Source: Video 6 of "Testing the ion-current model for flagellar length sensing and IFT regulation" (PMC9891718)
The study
The authors measure and manipulate calcium in the flagella of the green alga Chlamydomonas reinhardtii and quantify intraflagellar transport (IFT), the movement of protein trains along the flagellum, to test whether calcium entry could tell the cell how long its flagella are.

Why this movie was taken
It is one of a set of KAP-GFP movies (control, ppr2 mutant, EGTA-treated, CaCl2-treated) turned into kymographs to measure IFT. This one is a living fla3 ppr2 KAP-GFP cell. ppr2 carries an insertion in the gene for CAV2, a voltage-gated calcium channel of the flagellar membrane. KAP-GFP labels a subunit of kinesin-2, the motor that carries IFT trains towards the flagellar tip. Flagella were removed by pH shock and imaged during regrowth by TIRF microscopy, with cells on poly-lysine-coated glass under agarose. Single greyscale panel; the only label is the scale bar, 5 µm. Taken at 20 frames per second and played in real time; no clock is printed.

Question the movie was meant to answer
How does the kinesin-2 signal enter and move along the flagella in a cell with a mutated flagellar calcium channel?

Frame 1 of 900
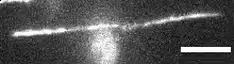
This Chlamydomonas cell is supplying two regrowing flagella with kinesin-2, reported here by its KAP-GFP subunit. The flagella splay in opposite directions, and their bases probably lie in a dim stretch just beside the cell body's broad glow (out-of-focus KAP-GFP, perhaps with chloroplast autofluorescence), so one flagellum runs across that glow. From other work, kinesin-2 gathers with IFT proteins at the basal bodies, enters as trains and walks along the axonemal microtubules at about 2 µm/s, carrying tubulin and other cargo to the tip, where the axoneme grows. Dynein returns the trains, while in this alga most kinesin-2 leaves them at the tip and diffuses back to the base (PMC5662288).

In the ion-current model, a longer flagellum has more calcium channels, so more calcium enters and restrains kinesin-2 entry. The ppr2 mutation in CAV2 tests this: if the model holds, weaker calcium entry should relieve that restraint.

Both flagella already measure about 9–11 µm against the scale bar, so regrowth is well advanced. KAP-GFP lies along most of each shaft in uneven, partly merged patches, so the motor clearly enters without normal CAV2. The stronger distal signal may include returning motor, since diffusing KAP-GFP is densest towards the tip in other cells (PMC5662288), or reflect closer contact with the glass, since TIRF dims raised segments. One frame cannot show direction, speed or entry rate.

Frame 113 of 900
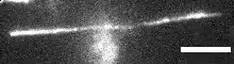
Kinesin-2 is moving along both flagella as trains, which leave in opposite directions from the dim stretch beside the cell-body glow and redraw the KAP-GFP pattern within about 5.6 s while the flagella hardly move. The two bases therefore lie in that stretch, and the densely labelled flagellum crosses the glow on its way out. In the flagellum with separate patches, two bright trains follow each other at about 1.0–1.2 µm/s in the proximal part and 1.4–1.5 µm/s farther out. A train in the densely labelled flagellum runs at about 1.7 µm/s, reaching nearly 2 µm/s distally, the known anterograde IFT speed.

New trains follow the departing ones, so entry continues with CAV2 disrupted, and their uneven brightness and spacing suggest release in pulses. One train in the densely labelled flagellum appears to stop about 5 µm from its base for roughly 1 s before moving on. Anterograde trains pause only rarely in other Chlamydomonas cells (PMC3679542); nothing here shows why this one does.

In the last second the densely labelled tip brightens and its bright edge lies about 0.2 µm farther out. That is far too fast for regrowth; probably motor reached the tip, or the tip came nearer the glass.

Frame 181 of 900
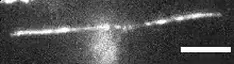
Kinesin-2 keeps entering both flagella as a succession of trains over these 3.4 s. In the densely labelled flagellum, a strong KAP-GFP train crosses the cell-body stretch at about 1 µm/s, speeds up to about 1.5 µm/s and runs into the distal signal. A second creeps at only 0.7–0.8 µm/s through the first 2 µm of shaft, with a weak stretch ahead of it. Motors may still be engaging near the base or meeting resistance there, or a shaft sloping down to the glass may foreshorten their path.

In the other flagellum, two trains emerge about 1.1 s apart, start at about 1.1 µm/s and quicken farther out, ending about 2 µm apart. Faint specks show at the flagellar bases towards the end, just as the cell-body glow drops abruptly. The cell body probably shifted slightly against the glass, so brightness at the bases is not yet a measure of motor there.

KAP-GFP fades at the tip of the densely labelled flagellum, whose length has not visibly changed. Motor may have left by diffusion, or the tip may have lifted from the glass. Without the control, these departures cannot show whether losing CAV2 changes entry.

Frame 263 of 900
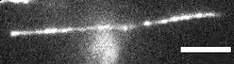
Both flagella keep drawing in kinesin-2 in closely spaced trains. In the densely labelled flagellum, the creeping train speeds up to about 1.5–1.8 µm/s, and a second that has just left the base quickens from about 1.3 to 1.8 µm/s. They appear as separate KAP-GFP spots about 1.5 µm apart midway through the interval and then approach the distal signal. The opposite flagellum carries two strong trains running nearly together. Each starts slowly, the leading one at about 0.8 µm/s, and reaches 1.6–1.8 µm/s farther out, with a compact new one behind them by the end.

The dim proximal segment of that flagellum briefly fills with signal as these trains pass. Beside the cell-body glow one speck, with a fainter one about 0.6 µm away, stays put while trains move off on either side. These are probably motor pools at the two flagellar bases, since KAP-GFP in other cells forms spots near each basal body (PMC5451262).

KAP-GFP at the densely labelled tip dims and is bright again by the end, with length unchanged. Arriving motor probably accumulates before dispersing, though tip height could contribute. Growth over 4 s would be too small to see.

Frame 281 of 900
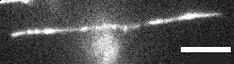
Kinesin-2 trains keep advancing in both flagella during this 0.9 s. In the flagellum with the dim proximal segment, the compact train moves tipward at only about 0.8 µm/s and stretches to about twice its length, its front advancing more than its rear. A second train is starting behind it, so part of the stretching may be new motor joining the tail, or motor becoming visible as the shaft nears the glass. The fixed speck at the bases has not moved while faint KAP-GFP extends beyond it, as expected for a pool that trains leave.

In the other flagellum, a small KAP-GFP train emerges from the cell-body glow at nearly 2 µm/s and lies about 4 µm from its base by the end, with another following over the cell-body stretch. Its bright tip spot fades within about 0.5 s, as the tip shifts slightly sideways. Tip movement could therefore explain some of this loss, alongside motor dispersal. CAV2's effect on entry still needs the control.

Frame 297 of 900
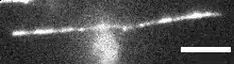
Kinesin-2 keeps moving tipward in both flagella during this 0.8 s, while the first micrometre of the densely labelled flagellum empties behind a departing train. In the flagellum with the dim proximal segment, the train that had stretched advances about 1 µm at roughly 1.3 µm/s without lengthening further, so the earlier stretching was not a steady dispersal. Behind it, faint signal beyond the specks condenses into a compact train starting at only about 0.7 µm/s. Several motors may be gathering into a train there, or the raised shaft may distort the apparent speed; the speck itself stays put.

In the opposite flagellum, the small train that left the cell-body glow advances over 1 µm at about 1.6 µm/s, with another behind it. Its basal speck stays bright while the stretch just beyond weakens and the cell-body glow is steady. This fits a pool that holds motor between departures. Its tip brightens again as it straightens slightly, so arriving motor and closer glass contact remain hard to separate.

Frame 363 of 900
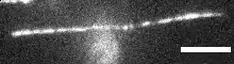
The cell sends closely spaced kinesin-2 trains into both flagella during these 3.3 s. In the flagellum with the dim proximal segment, the slow compact train speeds up to about 1.4–1.7 µm/s in mid-shaft and merges with the distal KAP-GFP. A fainter train follows at about 1.3 µm/s. A third is starting out at about 0.9 µm/s. Trains repeatedly start slowly just beyond the basal specks, whether from a sloping shaft, gradual engagement of motors or resistance near the base.

In the densely labelled flagellum, two strong trains leave the base about 0.8 s apart and cross the cell-body stretch, quickening from about 1.0 to nearly 1.9 µm/s. The slow start is thus shared by both flagella. The basal speck dims as they go and recovers within about a second, consistent with a pool that partly empties and reloads. A small cluster about 4 µm from the base stays put for roughly 2 s until these trains reach it. It has probably paused on the axoneme or membrane and may then be swept into the passing signal.

The cell-body glow drops at the end, so the cell may have shifted slightly. Neither flagellum measurably lengthens, as expected over 3 s.

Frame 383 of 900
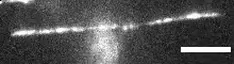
The cell keeps both flagella supplied over this 1 s, and the two strong trains in the densely labelled flagellum stay distinct after passing the paused cluster. They run about 1.6 µm apart at roughly 1.3–1.7 µm/s with their spacing largely kept, as expected for motors walking along the same axoneme. KAP-GFP is weaker just behind them, while smaller trains are already leaving the base across the cell-body stretch. Release has therefore weakened rather than stopped.

In the opposite flagellum, the third train moves at about 1 µm/s at first. It then appears to speed up to about 1.5 µm/s, although its front merges with KAP-GFP ahead. This again is a slow start followed by ordinary walking speed. No compact train follows it yet. The bright distal patch moves only about 0.3 µm, too slowly to be a single train in transit. Motor may be held there, or that segment lies closest to the glass.

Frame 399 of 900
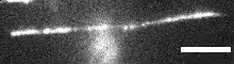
Kinesin-2 keeps walking tipward in both flagella during this 0.8 s, and further trains are under way behind the leaders. In the densely labelled flagellum, the two trains advance about 1.3–1.4 µm, at roughly 1.6–1.8 µm/s, and stay separable until near the end, when the rear one stretches towards the one ahead. Smaller KAP-GFP trains follow them across the cell-body stretch, while the first micrometre beyond the basal speck has emptied. The cell is therefore filling the gap with a smaller release and has paused again at this base.

In the opposite flagellum, a faint spot emerges beyond the basal specks and creeps outward at about 1 µm/s, the same slow start as before. The third train merges further into the distal signal.

The bright distal patch, which I took to be held in place, moves about 1 µm and spreads towards the tip. At least part of it was therefore motor in transit, perhaps several trains crowded together, although closer glass contact may still brighten that segment.

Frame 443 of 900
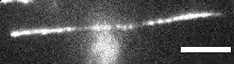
The cell sends a closely spaced run of at least three kinesin-2 trains along the flagellum with the dim proximal segment over these 2.2 s. The faint creeping spot brightens into a compact KAP-GFP train moving at about 1.2–1.4 µm/s, followed by another roughly 1.5 µm behind. By the end a third is leaving at about 1.2 µm/s. The speck near the cell now resolves into two, about 0.6 µm apart, that stay in place. Trains leave for one flagellum on one side of the pair and for the other flagellum on the other, so each speck probably marks one base.

The distal patch advances, then reappears in much the same place as trains run into it, so crowded cargo and closer glass contact probably both contribute.

In the opposite flagellum, several small trains leave the base and fill much of the weak stretch behind the earlier pair. The second of that pair reaches the end of the flagellum as the tip, which had dimmed, brightens with little length change. This is good evidence that arriving motor accumulates there, though height could matter. Release therefore continues with CAV2 disrupted.

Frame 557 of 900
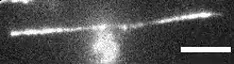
Kinesin-2 release changes pace over these 5.7 s without stopping. The flagellum with the dim proximal segment first receives at least three more compact trains. KAP-GFP spots start at about 1.1 µm/s just beyond the basal specks, then reach roughly 1.5 µm/s farther out. Distally, a bright train runs on to the tip at up to nearly 2 µm/s and the tip brightens as it arrives. In the last second or two the following signal is fainter and drawn out, with no compact train in the proximal half. The cell has probably launched smaller trains there, although that shaft lifting slightly off the glass would look similar.

In the opposite flagellum, a bright train quickens from about 1.4 to 1.9 µm/s and runs to the end, where the tip dims just before it arrives and brightens again afterwards. The first micrometre beyond its base clears about 3 s into the interval, and new trains then leave and cross the cell-body stretch. With CAV2 disrupted, entry therefore remains irregular, but only the control can show whether its rate or train size differs.

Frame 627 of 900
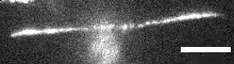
The cell restores a run of compact kinesin-2 trains to the flagellum with the dim proximal segment, so the fainter supply in the last note was only a brief lull. Its drawn-out KAP-GFP signal is followed by two trains about 0.7 µm apart, which start at about 0.8 µm/s and then move out at roughly 1.6 µm/s to merge with the distal signal. After about a second of weaker traffic, three more line up at similarly close spacing. The basal specks stay put, so they are not these trains.

In the opposite flagellum, several small trains leave the base and cross the cell-body stretch, while the shaft beyond it stays weak. Its tip is bright for about 2 s and then dims as it bends slightly, leaving a bright patch about 1 µm behind, so lifting off the glass is as likely as motor dispersing.

The cell-body glow drops abruptly about two thirds of the way through, after rising steadily. A step like that suggests the cell body shifted against the glass rather than bleaching, so small brightness changes around the bases should not be read as motor loss here.

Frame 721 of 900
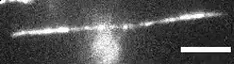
The cell interrupts its supply of compact kinesin-2 trains to the flagellum with the dim proximal segment, then resumes it. KAP-GFP trains first follow one another closely for about 1.5 s. A faint stretch then passes along the proximal half for about 1.5–2 s before a new compact train leaves the outer speck, at about 0.6 µm/s at first and 0.9 µm/s after a second. The trains ahead keep moving through this gap, so release or loading probably paused rather than the walking itself.

In the opposite flagellum, trains leave the inner speck every second or so and quicken from about 1.4 to 1.9 µm/s. Late on, one runs into the distal signal at 1.5–2 µm/s, leaving an abrupt rear edge and another small train behind.

The two tips behave differently. Beyond the gap, the tip brightens briefly twice, consistent with trains arriving and their motor dispersing. The densely labelled tip fades for more than 2 s and its bright edge draws back by about 0.2 µm, although trains keep heading towards it. That fits a tip lifting off the glass better than a loss of motor.

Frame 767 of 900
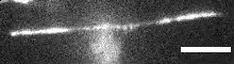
The cell delivers kinesin-2 along both flagella while thinning its supply to one of them over these 2.3 s. In the flagellum with the dim proximal segment, the front of the distal KAP-GFP advances about 1 µm tipward at roughly 1.5 µm/s, then stops just short of the faint tip. This supports crowded trains reaching the end of their run. A compact train follows at about 1.4–1.8 µm/s. The next starts at about 0.8 µm/s and speeds up before closing in on the signal ahead. No similar train replaces it, so a gap opens behind it, while the basal specks remain.

In the opposite flagellum, a small train joins the distal signal, and a weak stretch of about 2 µm opens behind it in mid-shaft. Entry itself has not stopped there: a new train leaves the inner speck halfway through and crosses the cell-body stretch at 1.4–1.6 µm/s. The two flagella are therefore being fed independently at this moment.

The densely labelled tip brightens within about a second as its edge moves out by about 0.2 µm, while the cell-body glow falls. The cell and flagellum have probably settled differently against the glass, though arriving motor could contribute.

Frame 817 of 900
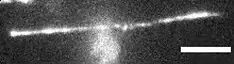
The cell pauses kinesin-2 release into both flagella for about 2 s and then releases trains from both bases within about 0.2 s of each other. In the densely labelled flagellum, a KAP-GFP train already under way quickens from about 1.0 to 1.6 µm/s and leaves an empty proximal stretch behind it, until a new train departs near the end. In the opposite flagellum, only a faint train leaves at the start, at about 1.1 µm/s, before the next ones.

The outer speck brightens during the gap and dims as its trains depart, which fits a basal pool that loads and then releases. The cell-body glow changes too, at its weakest midway and recovering as release resumes, so a small shift of the cell may exaggerate the change. One coincidence cannot show that the bases share a signal.

The trains that had crowded the densely labelled distal half spread out and run to the end at roughly 1.5–2 µm/s, while its tip stays bright at nearly unchanged length. Motor is probably arriving faster than it disperses. Release thus remains intermittent with CAV2 disrupted.

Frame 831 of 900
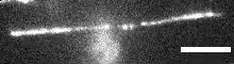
The cell sends kinesin-2 trains down both flagella over this 0.7 s, one from each side of the basal specks. In the densely labelled flagellum, a compact KAP-GFP spot just on the cell-body side of the inner speck moves outward across the glow at about 1.2 µm/s, leaving a weak stretch behind. Its steady course away from the base suits an anterograde train.

In the opposite flagellum, a compact train brightens beyond the specks and advances at about 1.1 µm/s, faster than at its start. The outer speck, which had dimmed as this group of trains set off, brightens again in the same place. This fits a basal pool reloading after a release; in other cells, bleached KAP-GFP at the basal bodies is replaced in under 4 s (PMC5451262).

The distal signal's front in that flagellum gains about 0.5 µm as a bright train nears the tip, so both sides remain supplied.

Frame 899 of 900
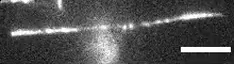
The cell briefly interrupts kinesin-2 supply to the flagellum beyond the outer speck, then restores it. Two trains already under way move out, the rear one speeding up from about 1.2 to 1.7 µm/s as it joins the distal signal, while a faint stretch of 1.5–2 s opens behind. The outer speck is brightest during that gap. KAP-GFP then extends from it, and it dims as two trains leave, the brighter at about 0.7–0.8 µm/s, and largely recovers within a second. This supports a basal pool that loads, partly empties and reloads, although slope may still slow the apparent start.

In the other flagellum, small trains keep leaving the inner speck across the cell-body stretch, becoming fainter, and the interval ends with a weak stretch of about 2 µm.

The tip beyond the outer speck brightens twice, first as a bright train runs into it, and fades with no visible lengthening. Motor probably arrives and disperses, though tip height could contribute. With CAV2 disrupted, kinesin-2 still enters in irregular pulses to the end; whether entry is increased requires the control.

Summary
This Chlamydomonas cell loads kinesin-2 at two flagellar bases and releases it as trains. The trains walk along the axonemes towards the tips, where, from other work, their cargo supports growth. Over 45 s, KAP-GFP trains moved outward in both flagella, typically at 0.9–1.1 µm/s in the first micrometre and 1.5–2 µm/s over much of the shaft, with no measurable lengthening of flagella about 11 and 9 µm long.

Two fixed specks, 0.6 µm apart beside the cell-body glow, mark the bases. Trains diverge from them, and the densely labelled flagellum crosses the glow on its way out.

Release was irregular. Closely spaced trains left at about 20–22 s, a fainter supply followed near 26–28 s, and a closely packed run returned by 31 s. The flagellum with the dim proximal segment had gaps near 33–34 s and 38 s. Both bases then paused and released again at about 40 s. Two trains or clusters seemed to pause for 1–2 s in mid-shaft (about 3–4 s and 15–17 s). Distal signal crowded and spread as motor arrived and dispersed, although tip height also affects TIRF brightness.

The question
This movie answers the question partly. In this ppr2 cell, kinesin-2 enters both flagella in irregular pulses and moves tipward at known anterograde speeds. Frames 1–113 show trains diverging from the bases, 363–399 successive trains keeping their spacing, and 767–817 a pause and resupply. Normal CAV2 is therefore not required for entry or transport.

A control KAP-GFP cell from the same study, with flagella of similar length, shows the same kind of traffic: about 0.5 distinguishable trains per second per flagellum against 0.5–0.65 here, with similar speeds and gaps at least as long. Irregular release is therefore not peculiar to ppr2. Faint trains are missed by this count; other work reports about one per second (PMC5451262). One cell of each kind cannot show whether entry is increased, as the ion-current model predicts. That needs many length-matched cells and kymographs. Calcium is not imaged, and uneven glass contact and slight cell shifts limit measurement here.

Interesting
1. Trains start at about 1 µm/s and reach 1.6 µm/s within about 2 µm of the base, in both flagella and in the control cell. Motors may engage gradually or meet resistance near the base; in C. elegans cilia, kinesin-II speeds up as it crosses the transition zone (PMC11043347). A shaft sloping down from the cell could give the same pattern. The pattern is clear, its cause uncertain. Three-dimensional tracking with a transition-zone marker would separate these.

2. The outer speck brightens before its own flagellum receives motor: over the whole movie its brightness leads the proximal signal by about 1.3 s (correlation about 0.5), and the inner speck does so more weakly for its flagellum. Frames 767–817 and 845–899 show it bright in a gap and dim as trains leave. This suggests a basal pool that loads and partly empties, with moderate confidence, because cell shifts also change speck brightness. Photobleaching the pool and relating its recovery to train size would test it.

3. Both bases paused and resumed together near frame 805, but their proximal signals are not correlated over the whole movie. The flagella appear to be fed independently, and that coincidence is probably chance or a cell shift. Longer recordings with marked bases, in control and ppr2 cells, would test weak coordination.

